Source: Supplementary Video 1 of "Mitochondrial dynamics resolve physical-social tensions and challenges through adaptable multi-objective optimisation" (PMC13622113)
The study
The authors film mitochondria in single hypocotyl cells of 4–5-day-old Arabidopsis seedlings, track them, and compare their spacing and encounters with simulated behaviours.

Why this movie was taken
It gives example cells with their analysis. Rows, top to bottom: two mtGFP cells (wildtype model), an msh1 mutant cell, and an msh1 cell from a seedling grown on 0.5 µM ciprofloxacin, which compromises mitochondrial DNA integrity. Left: confocal time-lapse; green is mitochondrial-targeted GFP; red is probably propidium iodide (cell wall) and/or chlorophyll, but the colour key is not stated. Middle: tracked trajectories, accumulating over time; the meaning of their colours is not stated. Right: encounter network; each dot is a mitochondrion (a tracked trajectory), and a line joins two that have come within 1.6 µm so far. Dot positions need not match positions in the cell. Each row has its own clock, running for about 3 min; frames are about 2 s apart. Scale bars 10 µm; the bottom row is shown at a smaller scale.

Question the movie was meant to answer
How do mitochondria move and meet over time in each cell, and how do the cells compare?

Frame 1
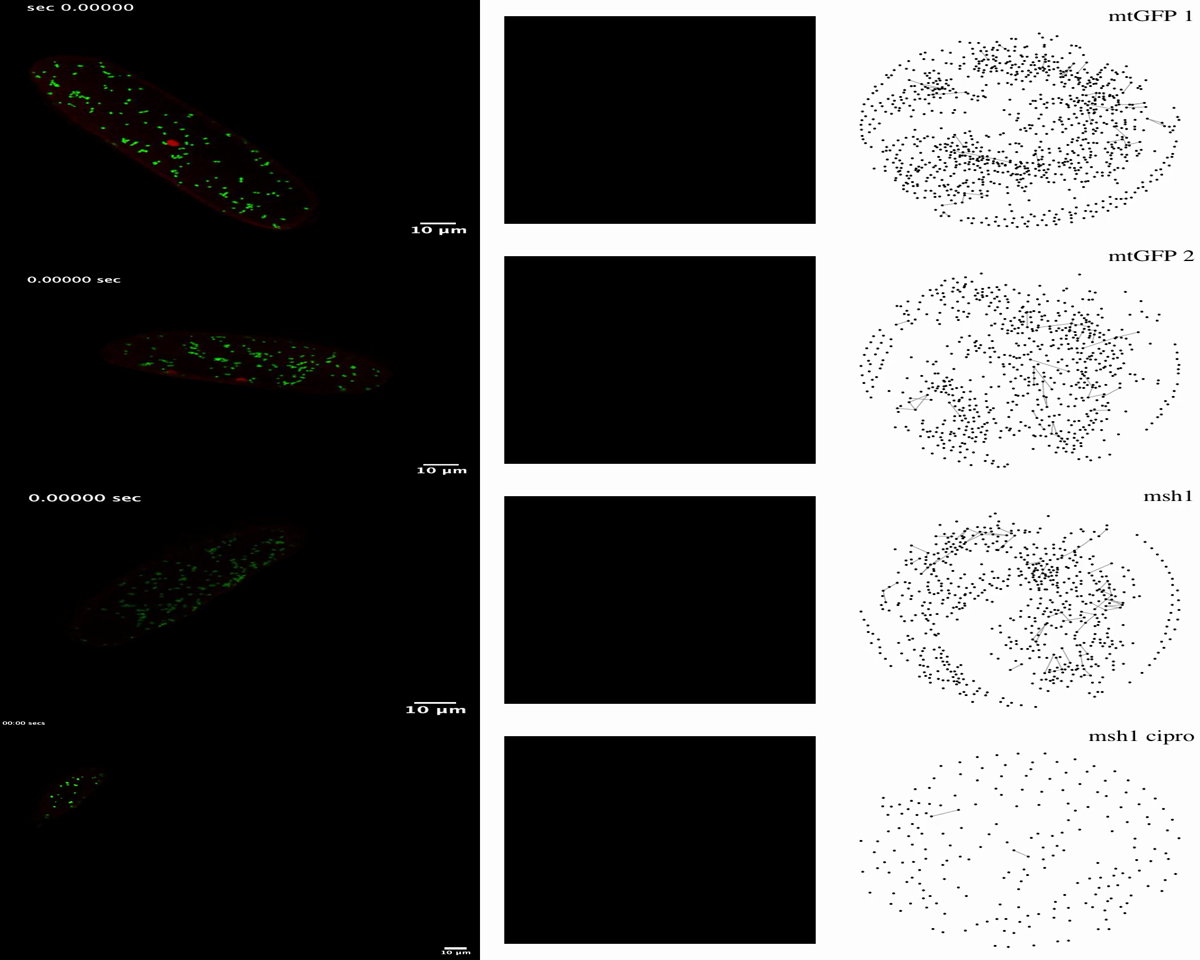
Each Arabidopsis hypocotyl cell holds its mitochondria as a population of separate organelles, seen here as scattered mtGFP-filled spots and short rods rather than one connected network. In such cells a large vacuole usually confines the cytoplasm to a thin layer and strands, where myosins carry mitochondria along actin and streaming sweeps them along. Movement spreads them out but also brings them together, and close encounters can allow fusion and exchange of mtDNA, important because many plant mitochondria carry less than a full genome [PMC10095876]. MSH1 helps maintain that DNA; losing it, with or without ciprofloxacin damage, tests whether cells change how their mitochondria meet.

At time zero, mitochondria are dispersed along all four cells, with some local groups. Motion cannot yet be judged, and no trajectories have accumulated. The few links mark mitochondria already within 1.6 µm, so they reflect starting proximity, not meetings through movement. All four networks contain several times more dots than there are visible mitochondria, probably because tracks that begin later, including broken ones, are already drawn. The ciprofloxacin-treated cell looks smaller even allowing for its scale and has fewer mitochondria in view (about 20, against 80 or more in the others) and fewer dots, so its raw link count will not compare directly. The msh1 cell's dimmer GFP could simply reflect expression or imaging settings.

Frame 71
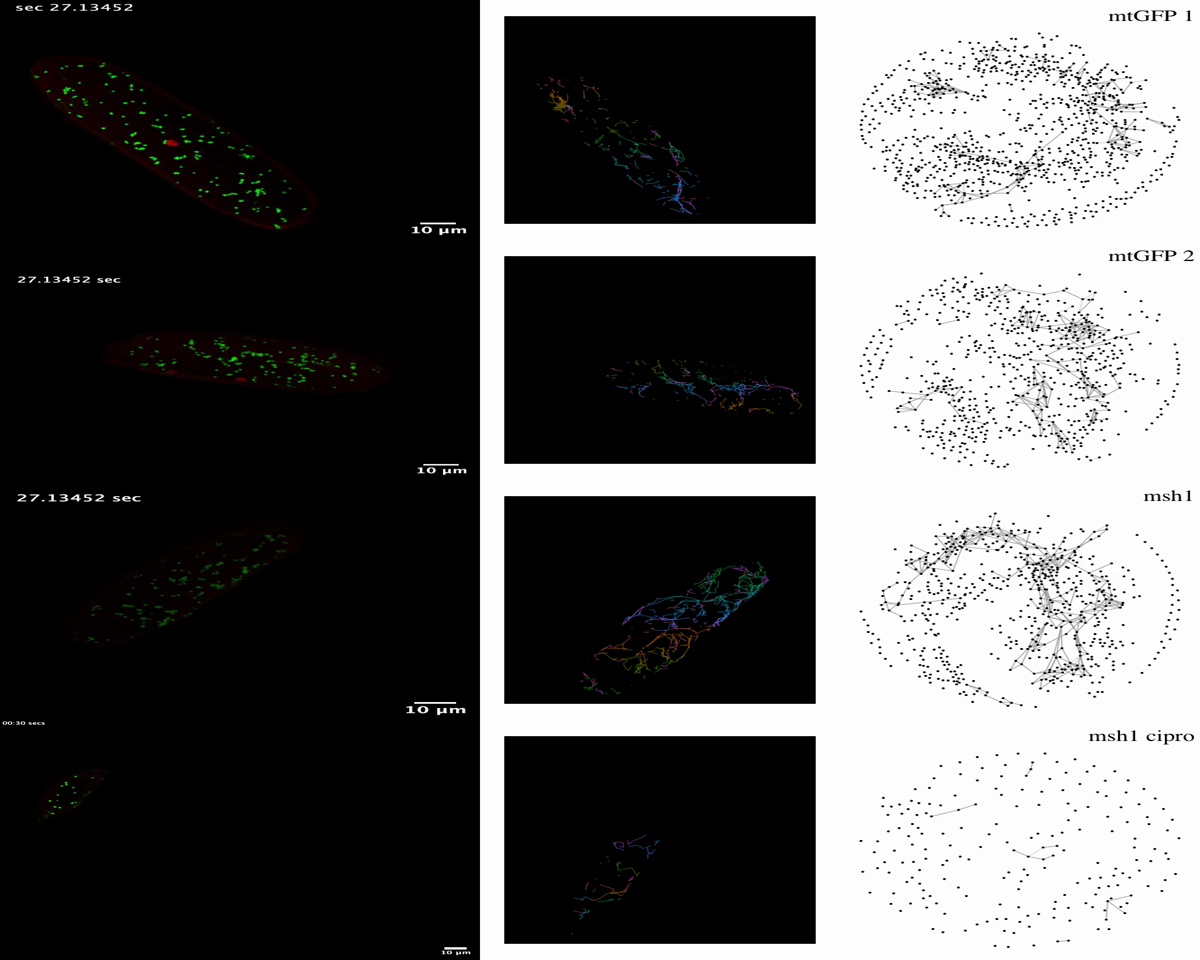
Mitochondria move unevenly, and the msh1 cell starts out the busiest: most wildtype mitochondria barely leave their starting place in these first seconds, while msh1 mitochondria typically move at 1.5 to 2 times the wildtype speed. In the second wildtype cell, a few successive tracks join into paths along the cell's long axis. In the first, most tracks are still short or mere points, with a tight tangle near one end and a busier shared route toward the other. Shared routes probably mark actin bundles or cytoplasmic strands carrying myosin-driven traffic; tangles suggest tethered or jostling mitochondria.

The msh1 cell builds a mesh of crossing tracks across most of its area, and its encounters are already joining into a broad web, while wildtype links remain in local clusters. Its early mixing fits its livelier motion, but one cell, with dim GFP that could cause tracking errors, cannot establish a mutant effect; across many cells, msh1 mitochondria were not faster than wildtype [PMC9467644]. The ciprofloxacin-treated cell adds only a few links, as expected with so few mitochondria in view. The links record proximity, not fusion.

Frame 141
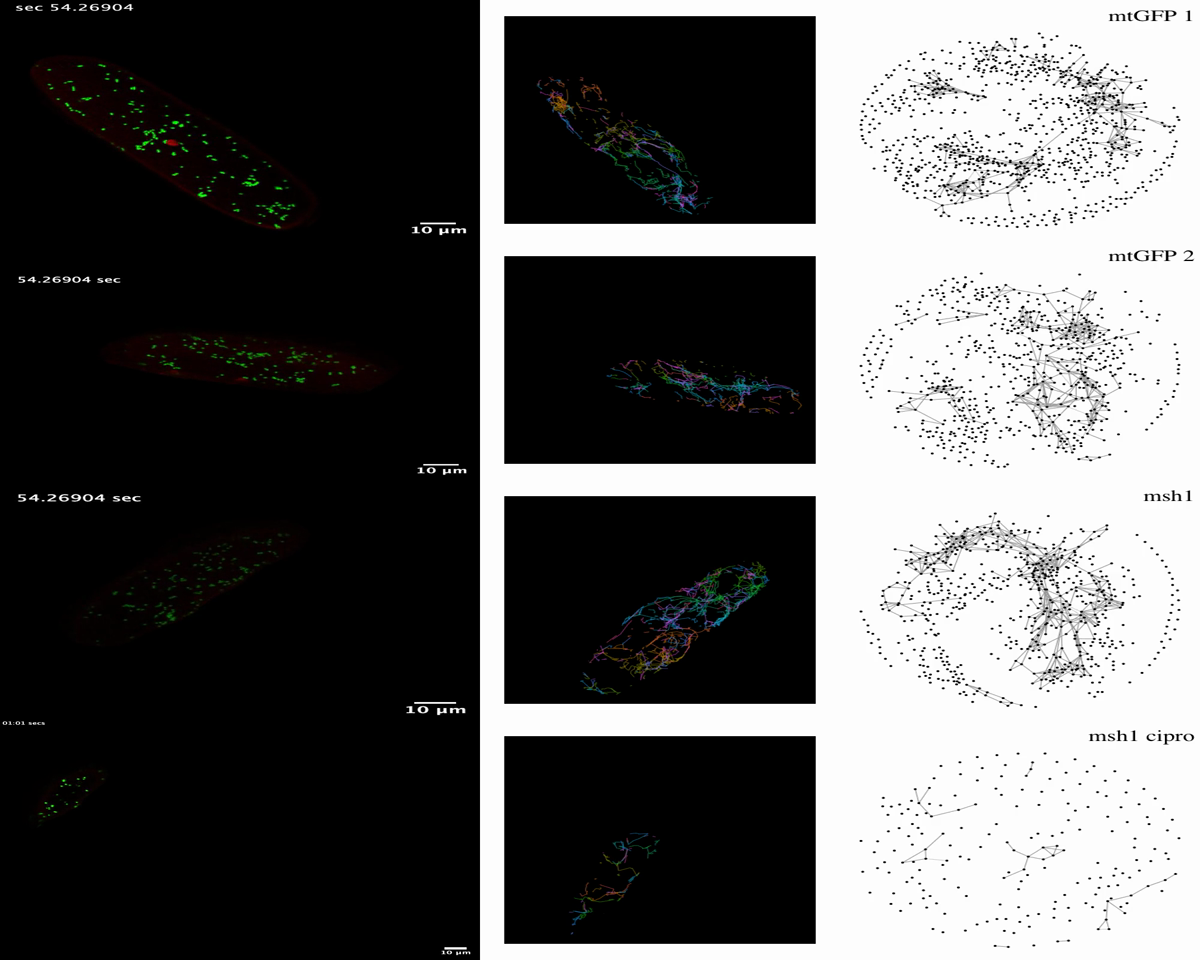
Mitochondria in both wildtype cells are speeding up, so they now mix over longer distances than they first did, while msh1 mitochondria keep the pace they began with. In the first wildtype cell, the mostly short tracks through the middle have joined into routes along the long axis, while the tangle near one end persists. Its new encounters mainly thicken existing groups, probably because mitochondria that share a strand or stay tethered keep meeting the same neighbours.

The second wildtype cell has linked several local groups into a web, leaving another group largely apart. This narrows the contrast with msh1, whose web is still much the broader of the two. Part of the early difference may therefore reflect how active each cell was when filming began, for reasons the movie does not show. The msh1 cell adds links mostly within its existing web, and its new tracks largely fill in the same mesh, suggesting repeated use of a lasting set of routes, probably actin-based.

The ciprofloxacin-treated cell's few encounters are growing into small, separate chains. Its mitochondria do move and meet, but too few are in view to judge whether treatment changes that behaviour.

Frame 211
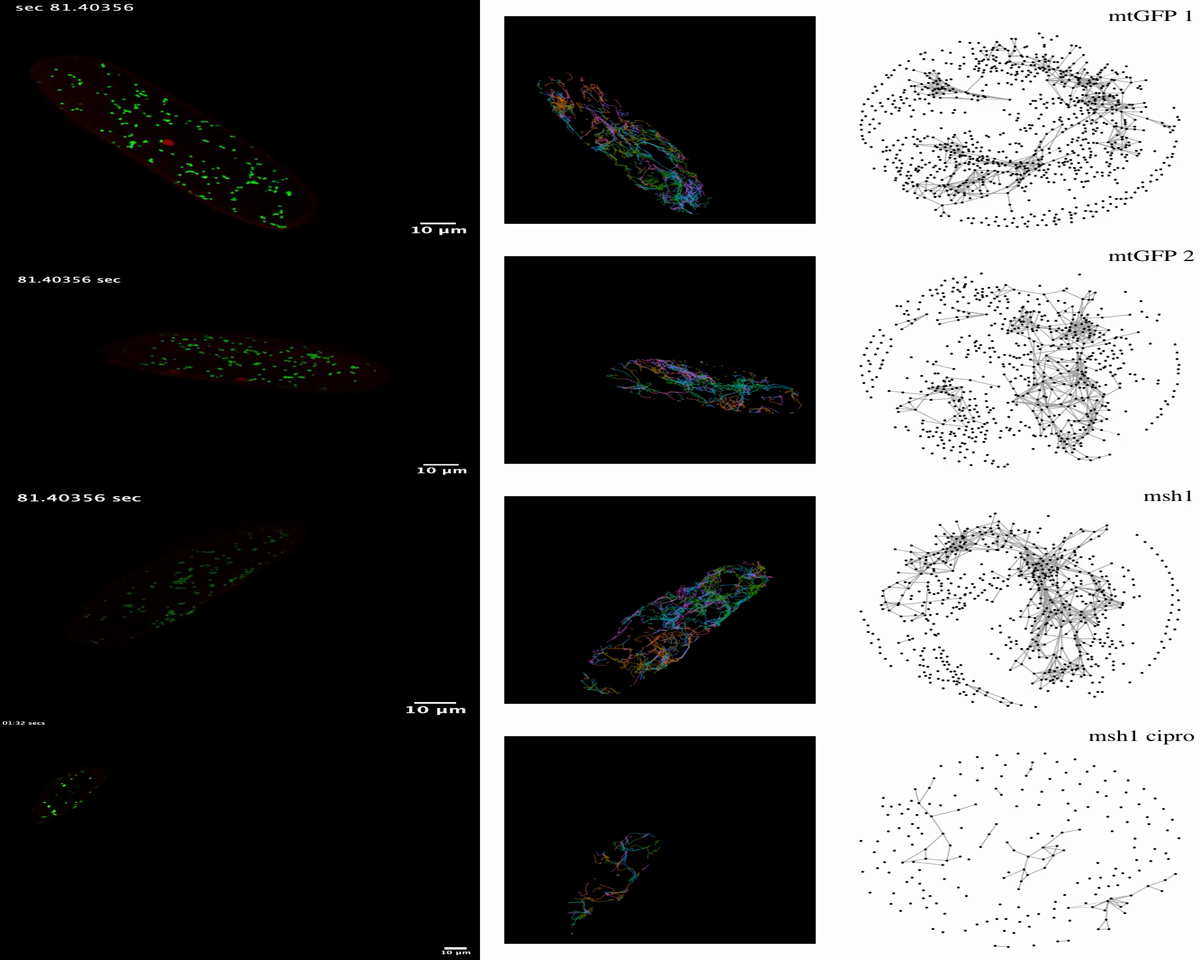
The first wildtype cell joins its two largest encounter groups: a mitochondrion that had bridged part of the gap meets members of the second group at about 60 to 68 s, and several further links follow. A broad web is therefore not peculiar to msh1. This comes as mitochondria in that cell keep speeding up, to about twice their starting pace, and new tracks cross between the earlier lengthwise routes to make a mesh over most of the cell. The second wildtype cell also moves faster than at first and mainly thickens its web, with its outlying group still apart. Throughout, motion reshuffles neighbours without gathering the population into one place.

The msh1 mitochondria keep skirting a few rounded areas that have stayed nearly track-free, even as paths around them are reused. These could be where the vacuole or another large organelle excludes cytoplasm, or gaps in the actin.

In the ciprofloxacin-treated cell, a new encounter bridges two formerly separate chains, showing how one moving mitochondrion can connect local groups. Its clock has run longer, about 92 s against 81 s, so its sparse network is not due to less time.

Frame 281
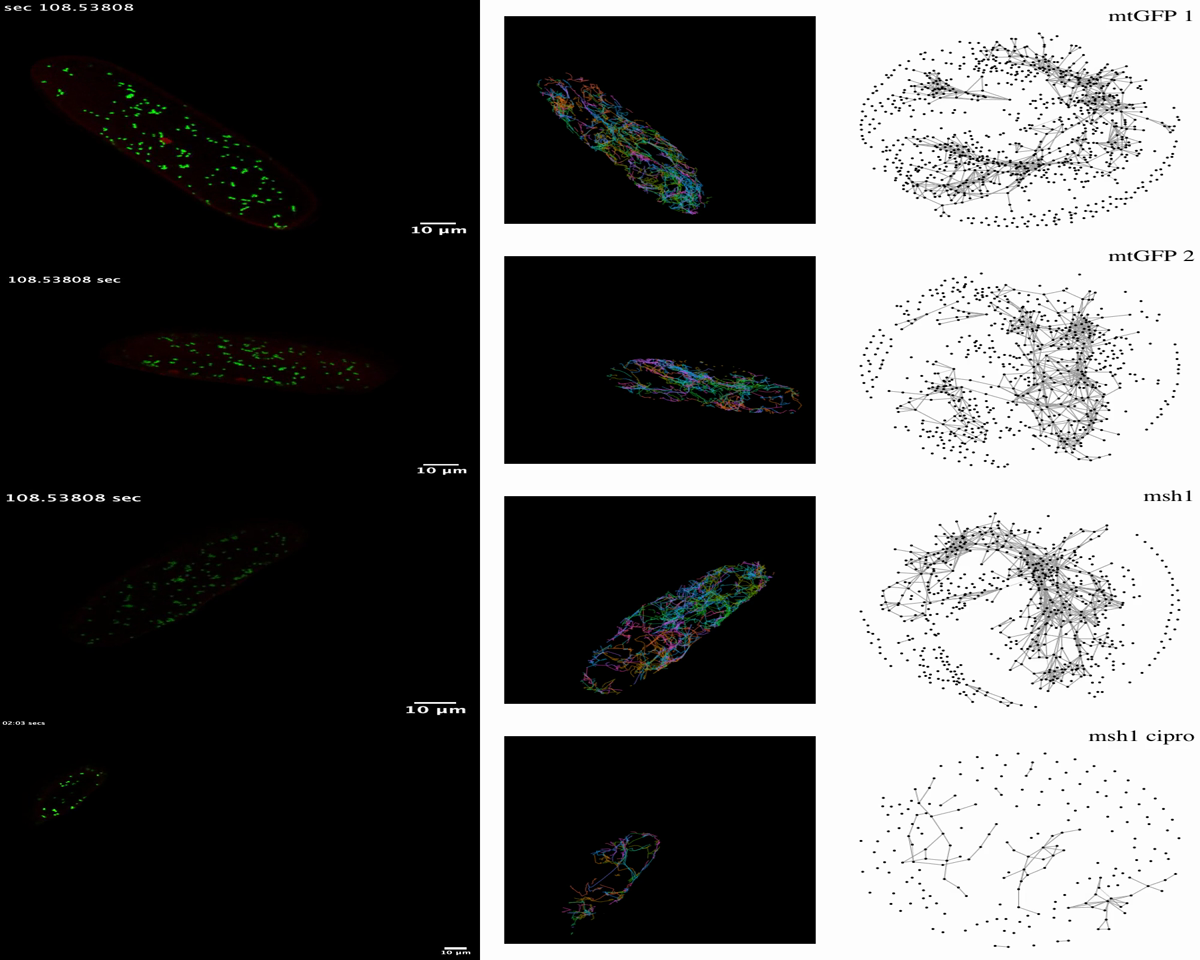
The second wildtype cell's mitochondria now join groups that had stayed apart: at about 93 s an encounter bridges the outlying group to the main web, and a second tie follows. A few long-range travellers may be enough to connect neighbourhoods that mostly meet internally. That would allow mtDNA exchange to spread cell-wide if such meetings led to fusion, which links do not show. The outlying group's separation was therefore delayed mixing, not a lasting barrier.

In the first wildtype cell, mitochondria reach their fastest pace, nearly three times that of the first 27 s, and the network gains links faster than before, as expected if motion drives encounters. They also drain from one end, which now holds fewer than half its starting share. One small wildtype group and a peripheral msh1 chain still look separate. In msh1, motion stays steady, tracks refill the existing mesh, and some track-free areas persist, supporting stable obstacles or gaps in the tracks.

In the ciprofloxacin-treated cell, mitochondria run along the cell's edges around a nearly track-free middle, probably in cytoplasm around the vacuole, although a slight focus change could also make interior mitochondria drop from view. Its chains lengthen, and one takes in a formerly separate pair, but the network stays sparse at about 123 s.

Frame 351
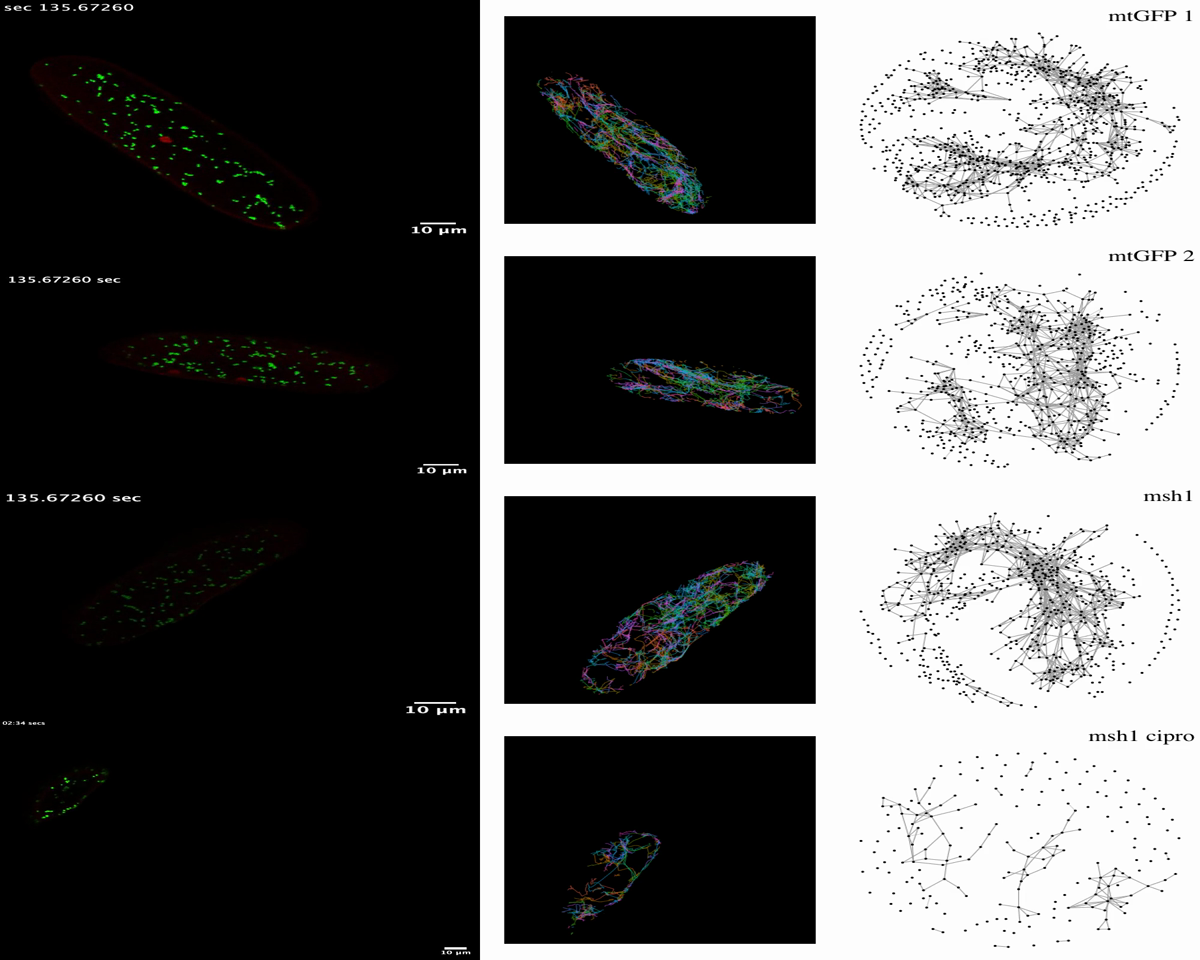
Mitochondria in all four cells keep revisiting established routes, but encounters still connect separate neighbourhoods as well as thickening old ones. In the first wildtype cell, the small group that had stood apart appears to gain its first tie to the main web at about 128 s. The second wildtype cell mainly reuses its lengthwise routes, and its once-outlying group gains many internal links while its ties to the main web rise from two to about four, which suggests that long-range crossings are rarer than local meetings.

In msh1, new links open a direct path between two arms of the web that were already joined the long way round, a shortcut that would shorten any relay between them. The peripheral chain still stands apart. These differences could reflect which mitochondria happened to travel rather than genotype.

The ciprofloxacin-treated cell's mitochondria increasingly line the cell's edges and crowd near its ends, with little traffic across the middle. Its local groups thicken but do not merge, even at about 154 s, as expected if few mitochondria are available to bridge them; slower mixing cannot be excluded.

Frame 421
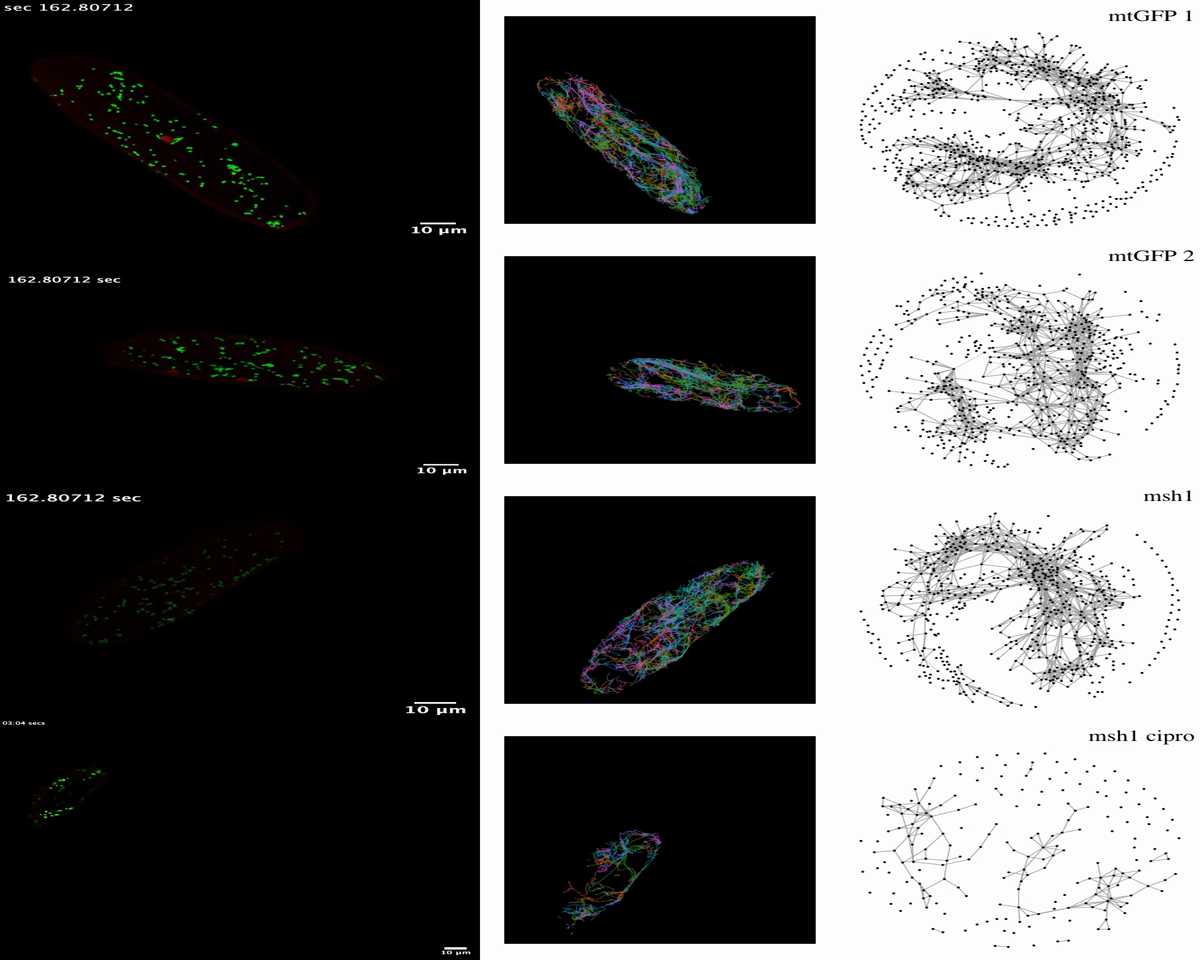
The ciprofloxacin-treated cell's mitochondria connect two of its three main encounter groups: a single meeting at about 157 s on its own clock links them, and the third stays apart when the clock reaches about 184 s. So even a sparse population can be bridged by one encounter. Its mitochondria still line the cell's edges and crowd its ends.

In the first wildtype cell, mitochondria form several loose clumps with gaps between them, while the population remains spread along the cell. Shared strands probably bring neighbours together briefly without holding them there. Its formerly separate small group gains a clear link across the gap to the main web at about 149 s. The second wildtype cell's once-outlying group now has about six ties. In msh1, mitochondria move toward one cell end, whose share of the population rises, while its peripheral chain remains separate.

Wildtype and msh1 cells both have broad webs now. Earlier work across many cells reported more connected msh1 encounter networks of similar size [PMC9467644], but these single cells cannot confirm that, nor separate a ciprofloxacin effect from the smaller cell's few mitochondria.

